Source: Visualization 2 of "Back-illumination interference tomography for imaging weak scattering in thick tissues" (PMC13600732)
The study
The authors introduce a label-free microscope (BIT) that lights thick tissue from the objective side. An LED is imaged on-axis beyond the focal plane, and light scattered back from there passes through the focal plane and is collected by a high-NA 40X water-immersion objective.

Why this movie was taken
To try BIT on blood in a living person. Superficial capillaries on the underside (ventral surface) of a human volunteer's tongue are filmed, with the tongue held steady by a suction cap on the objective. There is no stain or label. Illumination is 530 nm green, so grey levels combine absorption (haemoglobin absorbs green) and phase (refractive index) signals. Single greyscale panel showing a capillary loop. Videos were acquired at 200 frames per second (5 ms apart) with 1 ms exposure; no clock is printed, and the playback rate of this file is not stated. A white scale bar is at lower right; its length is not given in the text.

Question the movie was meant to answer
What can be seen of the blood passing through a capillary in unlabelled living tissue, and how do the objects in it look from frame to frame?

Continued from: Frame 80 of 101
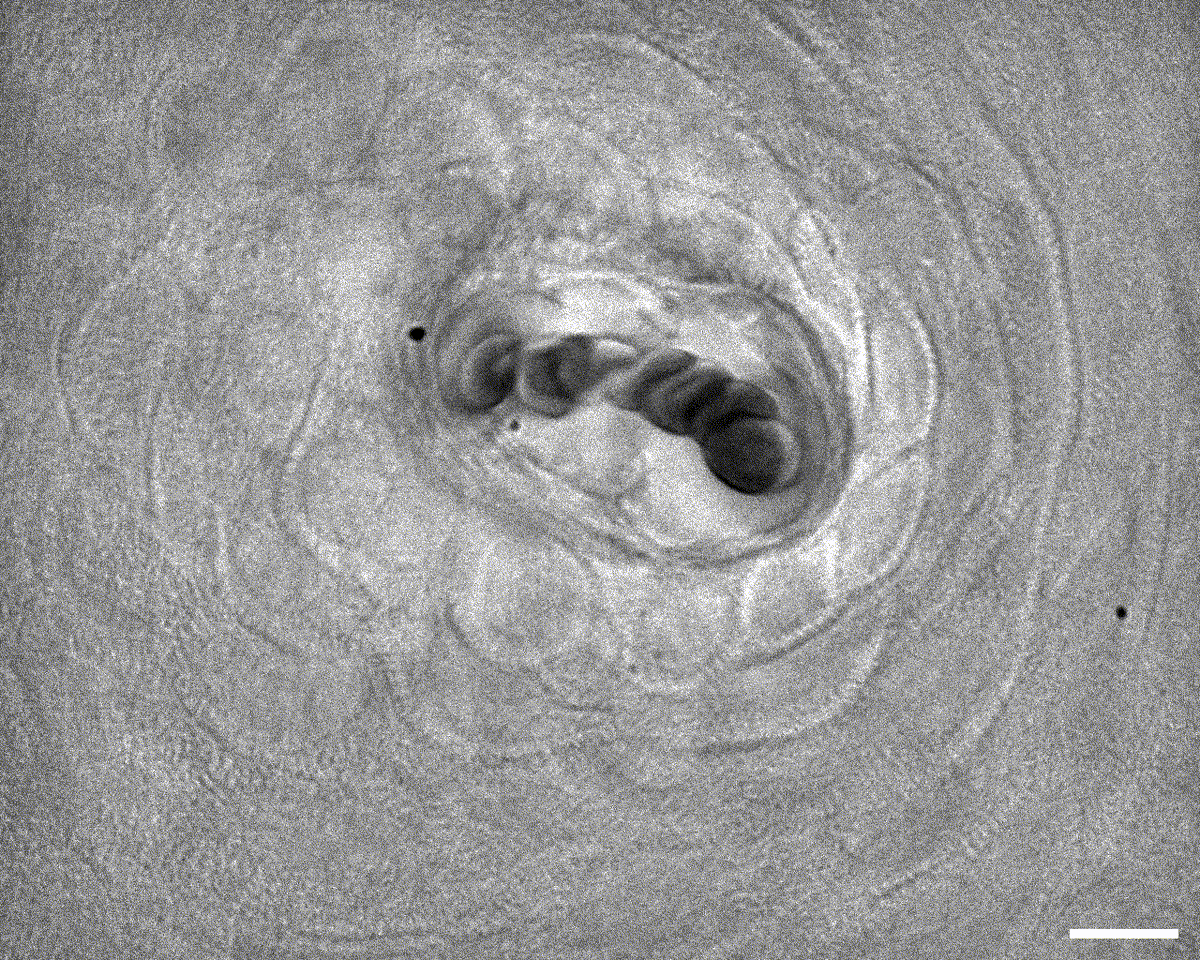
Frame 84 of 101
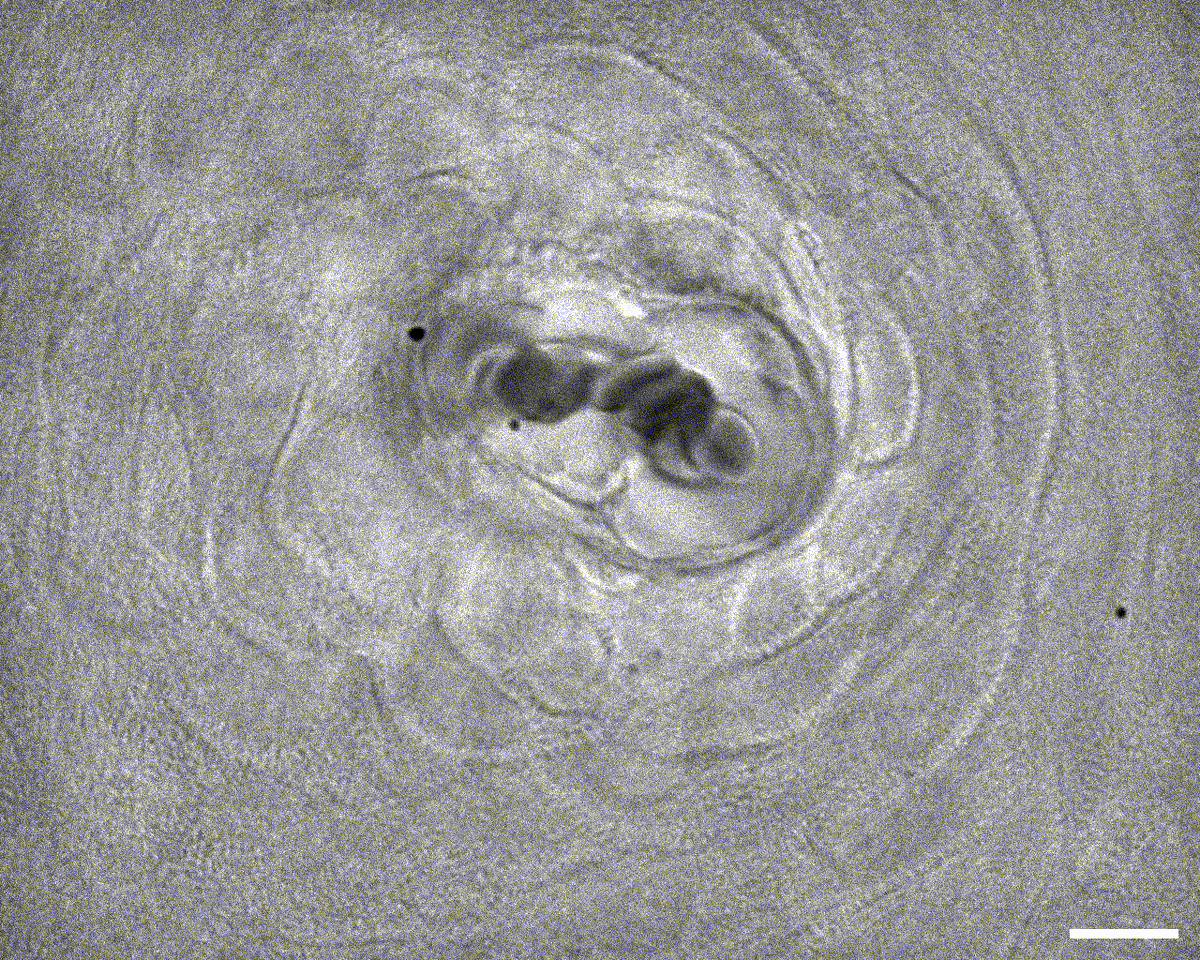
Red cells continue to rise, tilt across the bend and restack in the far limb, and two groups can now be followed together. In the last 5 ms, the very dark disc at the upstream mouth opens into oblique, overlapping cells. The paired discs ahead of it, and the narrow neck between the groups, advance by about the same distance. That step is roughly 0.5 scale bar after tissue drift is subtracted, so the column moves largely as a unit and the pace is steady.

Behind the opened stack comes a much paler, ringed disc, probably one red cell or a shallow stack. Its lower haemoglobin overlap supports the view that the darkest discs are several cells deep, and may signal a looser stretch of the train arriving.

About midway, the column crosses the bend as a continuous tilted row with no neck. Identities are least certain there, so the later neck is probably a new boundary. The compact cells once leading in the far limb have faded, consistent with descending out of focus. The flanking pale areas stay cell-free.

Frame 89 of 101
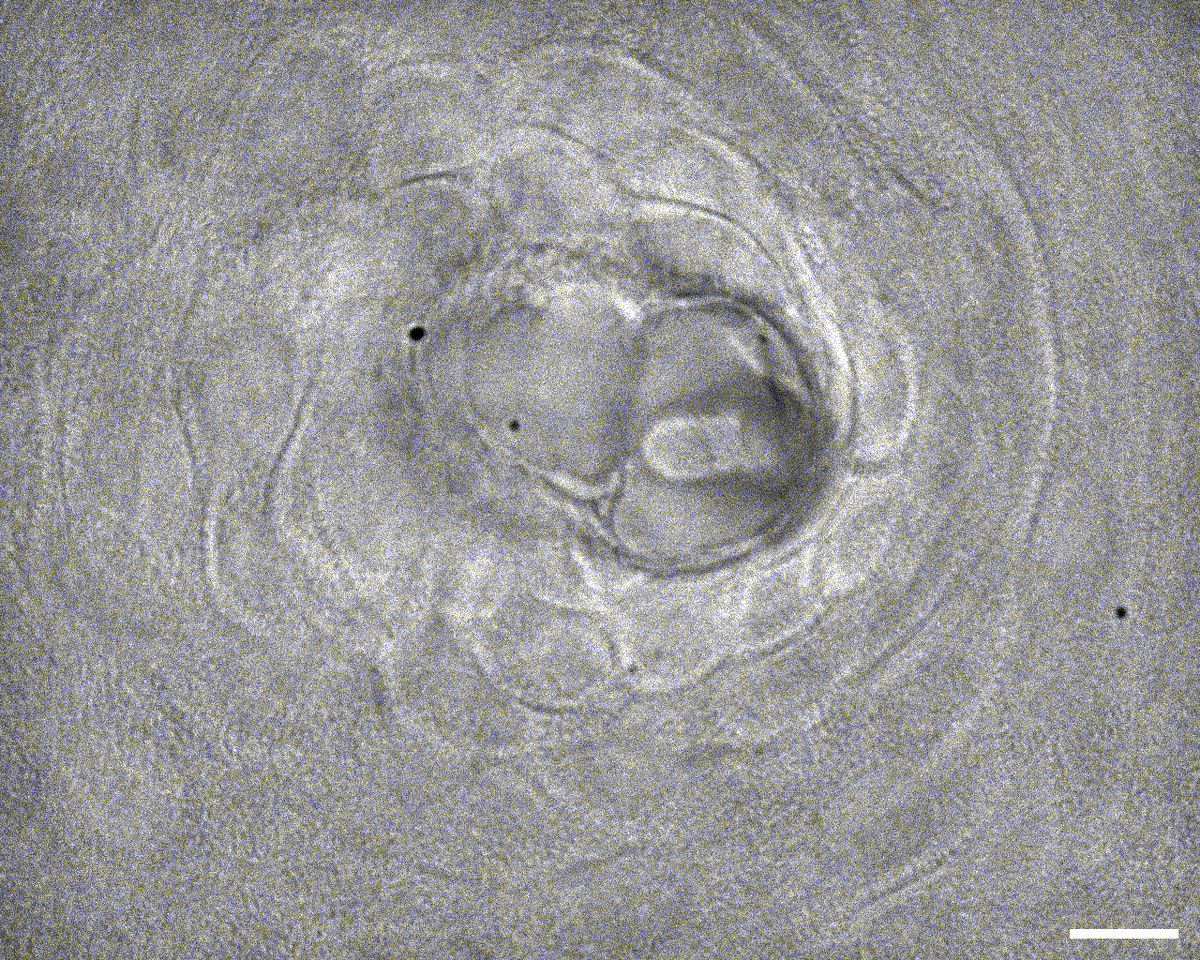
A second leukocyte is probably entering the loop, preceded by a plasma gap. The last red cells, ending in the paler, ringed disc, sweep over the bend into the far limb and fade within about 15–20 ms. Their steps are about 0.6 and 0.7 scale bar, then about 1.1. The cells may be running ahead of a slower, stiffer cell, or the vessel may be levelling out, but so abrupt a doubling may also mean that an acquisition is missing before the last step. Almost no haemoglobin then remains in the bend.

Into this gap a bright blur at the upstream mouth sharpens over about 10 ms into a pale, elongated body with a rounded front and grainy interior. It gains focus with only a small advance, which supports an upstream limb climbing toward the lens. Dark blood gathers behind and beside it, probably red cells held up in its wake, as with the first leukocyte. Its exact type is unproven.

With the cells gone, a border stands between the two profiles, yet no narrow capillary wall appears along the emptied path, so the lumen's true width remains unresolved.

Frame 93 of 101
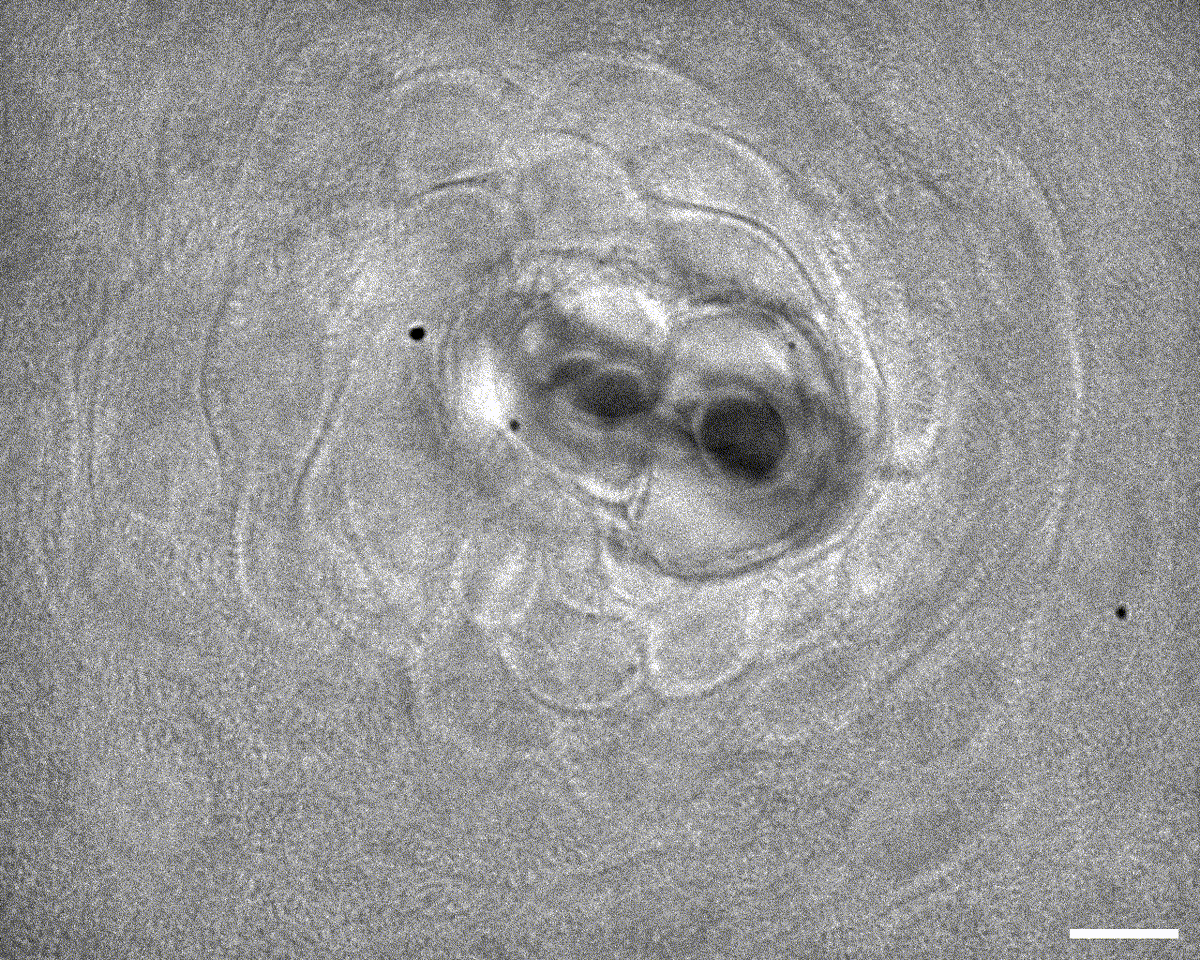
The second leukocyte crosses the bend with red cells packed behind it, repeating the gap, pale cell and train sequence of the first passage. After tissue drift is subtracted, it advances about 0.4–0.6 scale bar per frame, slower than the red cells that left just before, which supports the idea that it lagged and opened the gap. In the far limb it becomes shorter, broader and smoother, probably by relaxing or turning. Its last step is about one scale bar, but the tissue also moves about twice its usual distance in that step, so a missing acquisition explains it better than a sudden speeding up. The body is by then a bright blur, probably descending out of focus.

Red cells build up at the upstream mouth as dark, overlapping rings, then as a very dark disc, probably a face-on stack. In the last step, haemoglobin-rich cells cross behind the leukocyte, leaving one dark cluster in the far limb joined by a narrow neck to another dark disc at the mouth. The crossing cluster may be the earlier disc, but its identity is uncertain. The border between the profiles does not block this traffic, so it probably lies above or below the lumen.

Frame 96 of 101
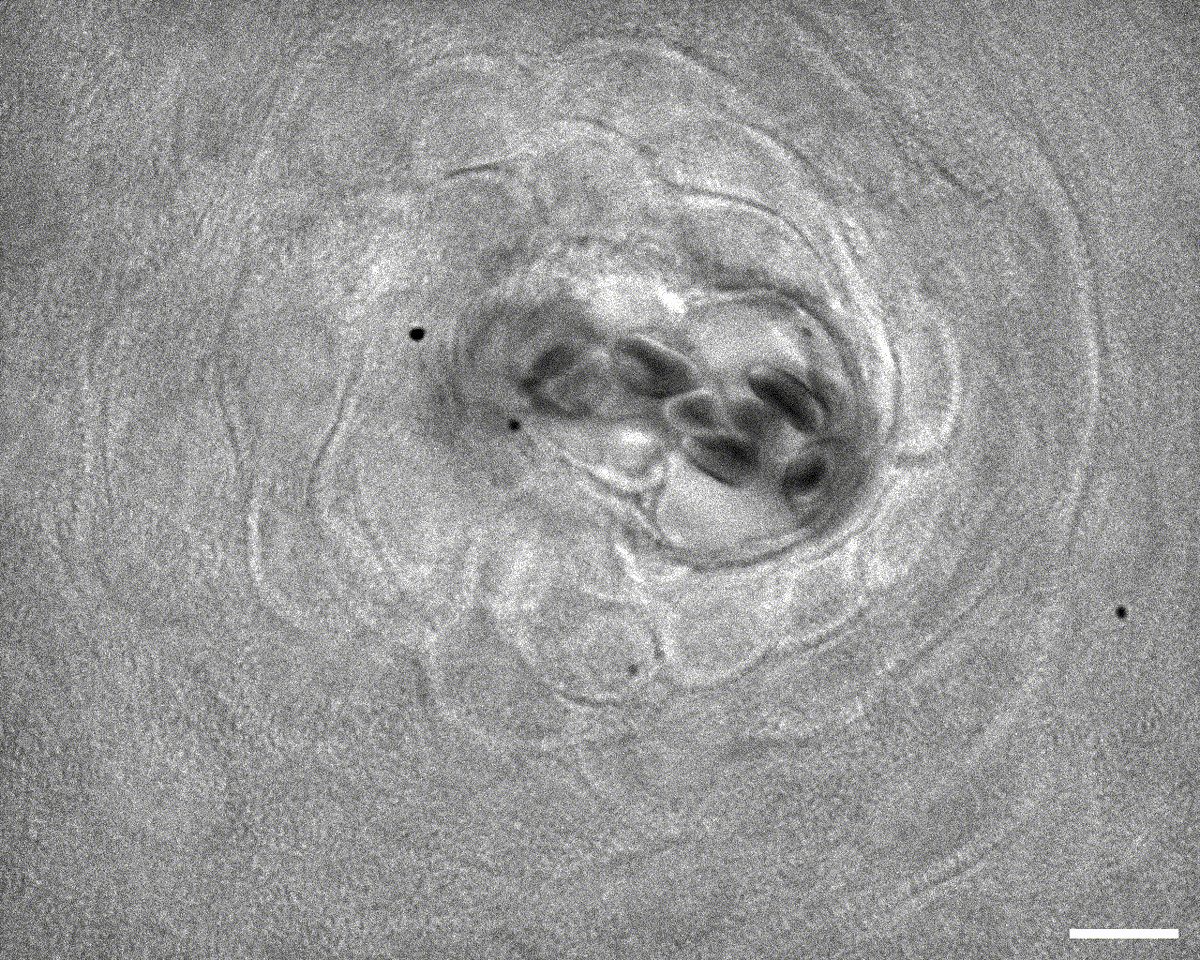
The second leukocyte has gone from view, probably carried down the far limb, and the red cells packed behind it now loosen into separate cells as they cross the bend. Within 5 ms the leading dark cluster advances about 0.6 scale bar after tissue drift is subtracted, while the very dark disc at the upstream mouth breaks into angular, overlapping outlines. It next gives way to crisp, crossing rims, then at least six distinct oval bodies. This supports the reading of that disc as a stack of face-on cells, and spreading them leaves less haemoglobin in each light path; better focus could sharpen them too. The exact cell-to-cell match is lost.

The ovals lie tilted, some side by side with pale gaps between, so the column is no longer tightly packed and is not single file here. One edges into the top of the lower pale pocket, which I had called cell-free. The usable lumen at the mouth is therefore probably wider than the usual stream, though overlap at different depths could mimic this.

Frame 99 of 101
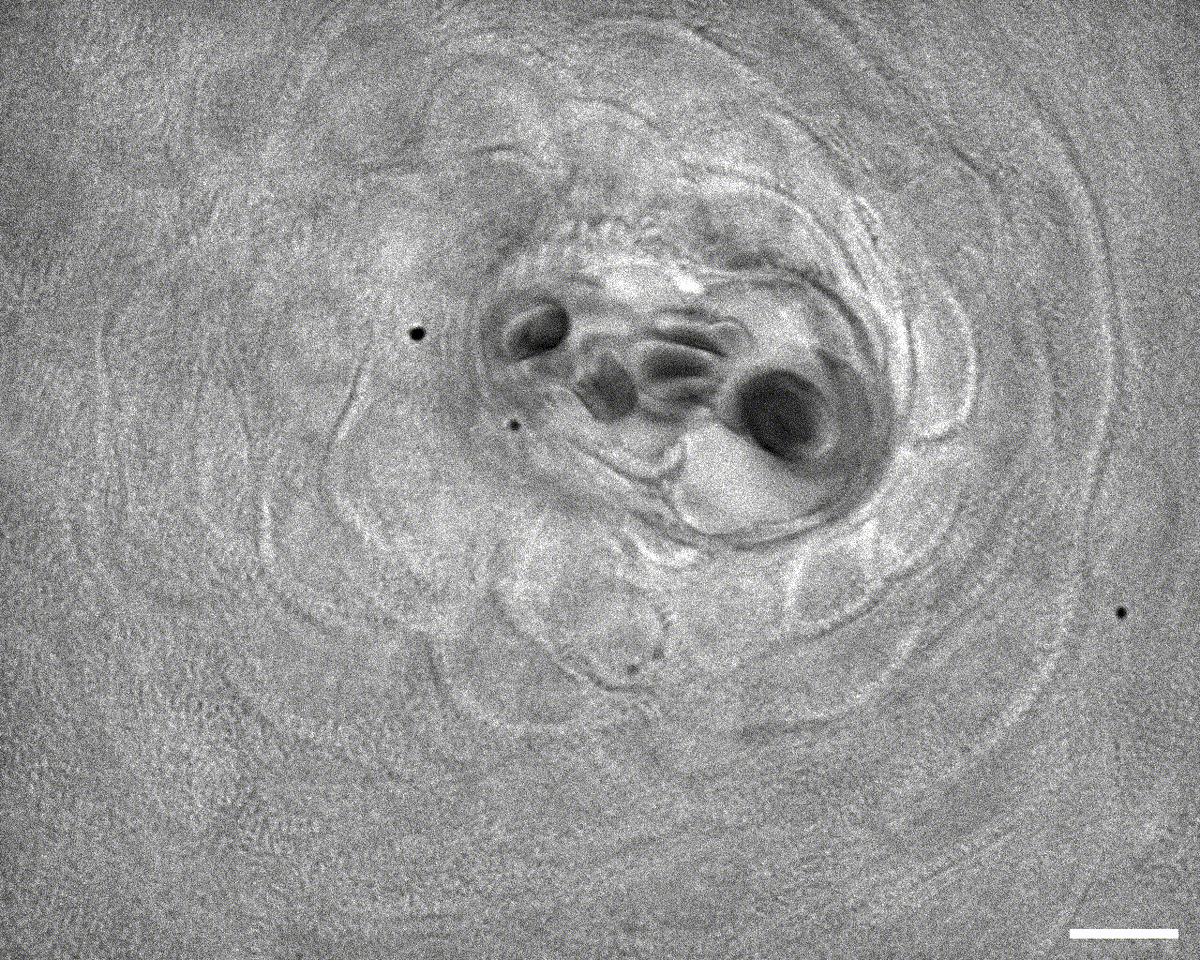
Red cells loosened behind the second leukocyte now cross the bend singly enough to follow, while a dense stack forms again upstream. A tilted oval cell near the junction moves into the far limb, becoming hooked, then kidney-shaped with a bright rim, then a compact dark oval. After tissue drift is subtracted, it advances about 0.4–0.5 scale bar every 5 ms. Smooth progress suggests one cell throughout, probably folding and turning in flow, though tilt alone could mimic much of the bending.

A cell behind it changes from narrow to ringed to angular at a similar pace. The upper tilted cell at the mouth covers about 0.3–0.4 scale bar per frame, slightly less than the cells ahead. It may still be climbing toward the lens, though slower flow near the wall is possible.

At the mouth, a double-rimmed disc is succeeded by a very dark one, probably cells again aligned along the light path. The loose arrangement was therefore a brief break in the packing.

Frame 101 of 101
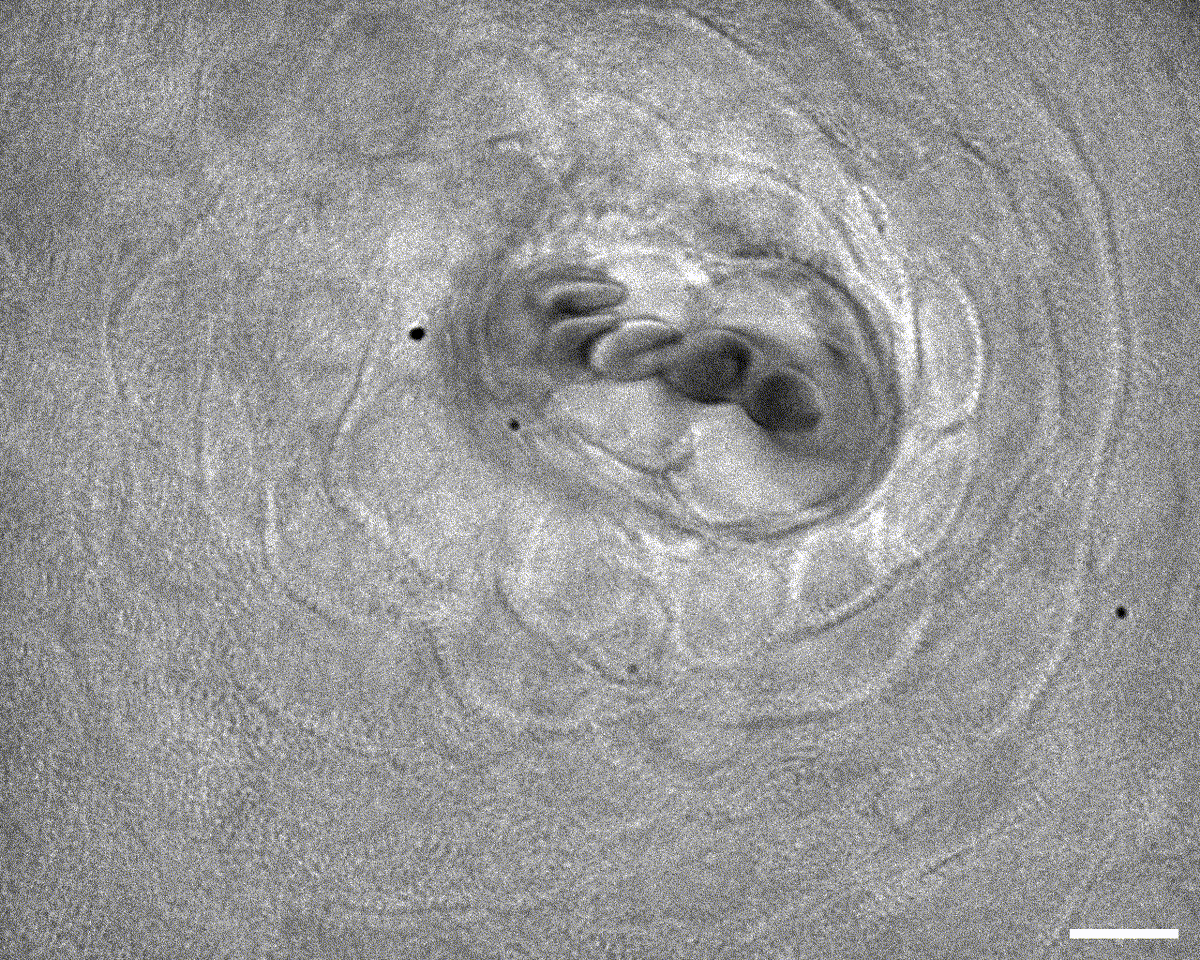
Red cells close ranks again after the loose stretch, so the open spacing behind the second leukocyte lasted only tens of milliseconds. The upper tilted cells sweep from the bend into the far limb by about 0.4–0.7 scale bar per frame after tissue drift is subtracted, with the longest steps once they are past the junction. That fits cells climbing at the mouth, then running level over the crest, though their look-alike outlines make the match between views uncertain. Ahead of them, the compact oval drops from view within 5 ms and the angular cell by the next frame, probably as the limb descends.

Upstream, the very dark disc opens into overlapping rounded bodies, again showing several cells within one stack. One frame later, a bright-rimmed oval and two dark bodies form a linked chain, but the exact match between cells is lost.

The lower pale pocket is empty again, and no further leukocyte appears. Single red cells can thus be followed over a few frames, until overlap, turning or depth hides them.

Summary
A capillary loop carries blood up toward the tongue's epithelium and back down, bringing red cells close to the tissue they supply. At 5 ms per frame the movie lasts about 0.5 s. Several single-frame jumps of the tissue, some matched by doubled steps of the blood, suggest that acquisitions are missing, so these times are minima. In the first 200 ms red cells keep streaming, but only blurred cores, rims and pale gaps can mostly be made out. By about 215 ms the flow direction is clear: cells leave the rounded profile, cross the bend and enter the far limb. A pale, granular cell, probably a leukocyte, crosses at about 220–260 ms, turning end over end as it enters, with a plasma gap ahead and red cells crowded behind. From about 340 to 420 ms red cells arrive as dark stacks, tilt apart over the bend and regroup beyond it, at roughly 0.7–0.9 mm/s if the discs are typical red cells. A second probable leukocyte repeats the gap-and-train sequence at about 430–460 ms. The red cells behind it loosen briefly, then pack again by 500 ms. Tissue motion shifts the loop and its focus throughout.

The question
The movie answers the question partly, and well at its best moments. Without labels, it shows dark red cells singly and in stacks, pale gaps that are probably plasma, and two larger, granular cells that are probably leukocytes (frames 45–53 and 87–93). A small lens-shaped body ahead of the first may be a platelet (frames 44–46). Red cells change from frame to frame between dark discs, ringed ovals, oblique ridges and narrow bars as they tilt, overlap, deform or leave focus (frames 74–84 and 94–101). Some cells or groups can be followed over several frames, best in 74–79, 83–86 and 96–101. Early frames resolve few individual cells. Leukocyte type, platelet identity, the capillary wall and exact cell counts remain unproven.

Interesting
1. Two probable leukocytes pass about 200 ms apart. Leukocytes are normally outnumbered several hundred to one by red cells, so this is unexpectedly frequent. The companion clip of this loop, 75 frames long, shows no comparable gap or pale cell, so the rate is not constant. It could be chance, a selected clip, or uneven delivery from upstream branches. I am fairly sure they are leukocytes, but unsure of the cause. Several minutes of recording, with blood counts, would test it.

2. Red cells repeatedly stack, fan out at the bend and restack. The companion clip shows similar stacks with no leukocyte in sight, so crowding behind one is not required. Crowding in a curved vessel or weak adhesion (rouleaux) could still produce it. Comparing capillaries at different flow speeds, and the volunteer's blood in a curved channel with and without aggregating proteins, would help separate them.

3. Wide pale areas flank the stream, yet the first leukocyte, and later an oval red cell at about 475 ms, reach into the lower one. They may be plasma, a glycocalyx layer or papilla tissue; I am uncertain. Focal stacks, or a plasma-filling fluorescent tracer in an animal tongue, could locate the endothelial wall.

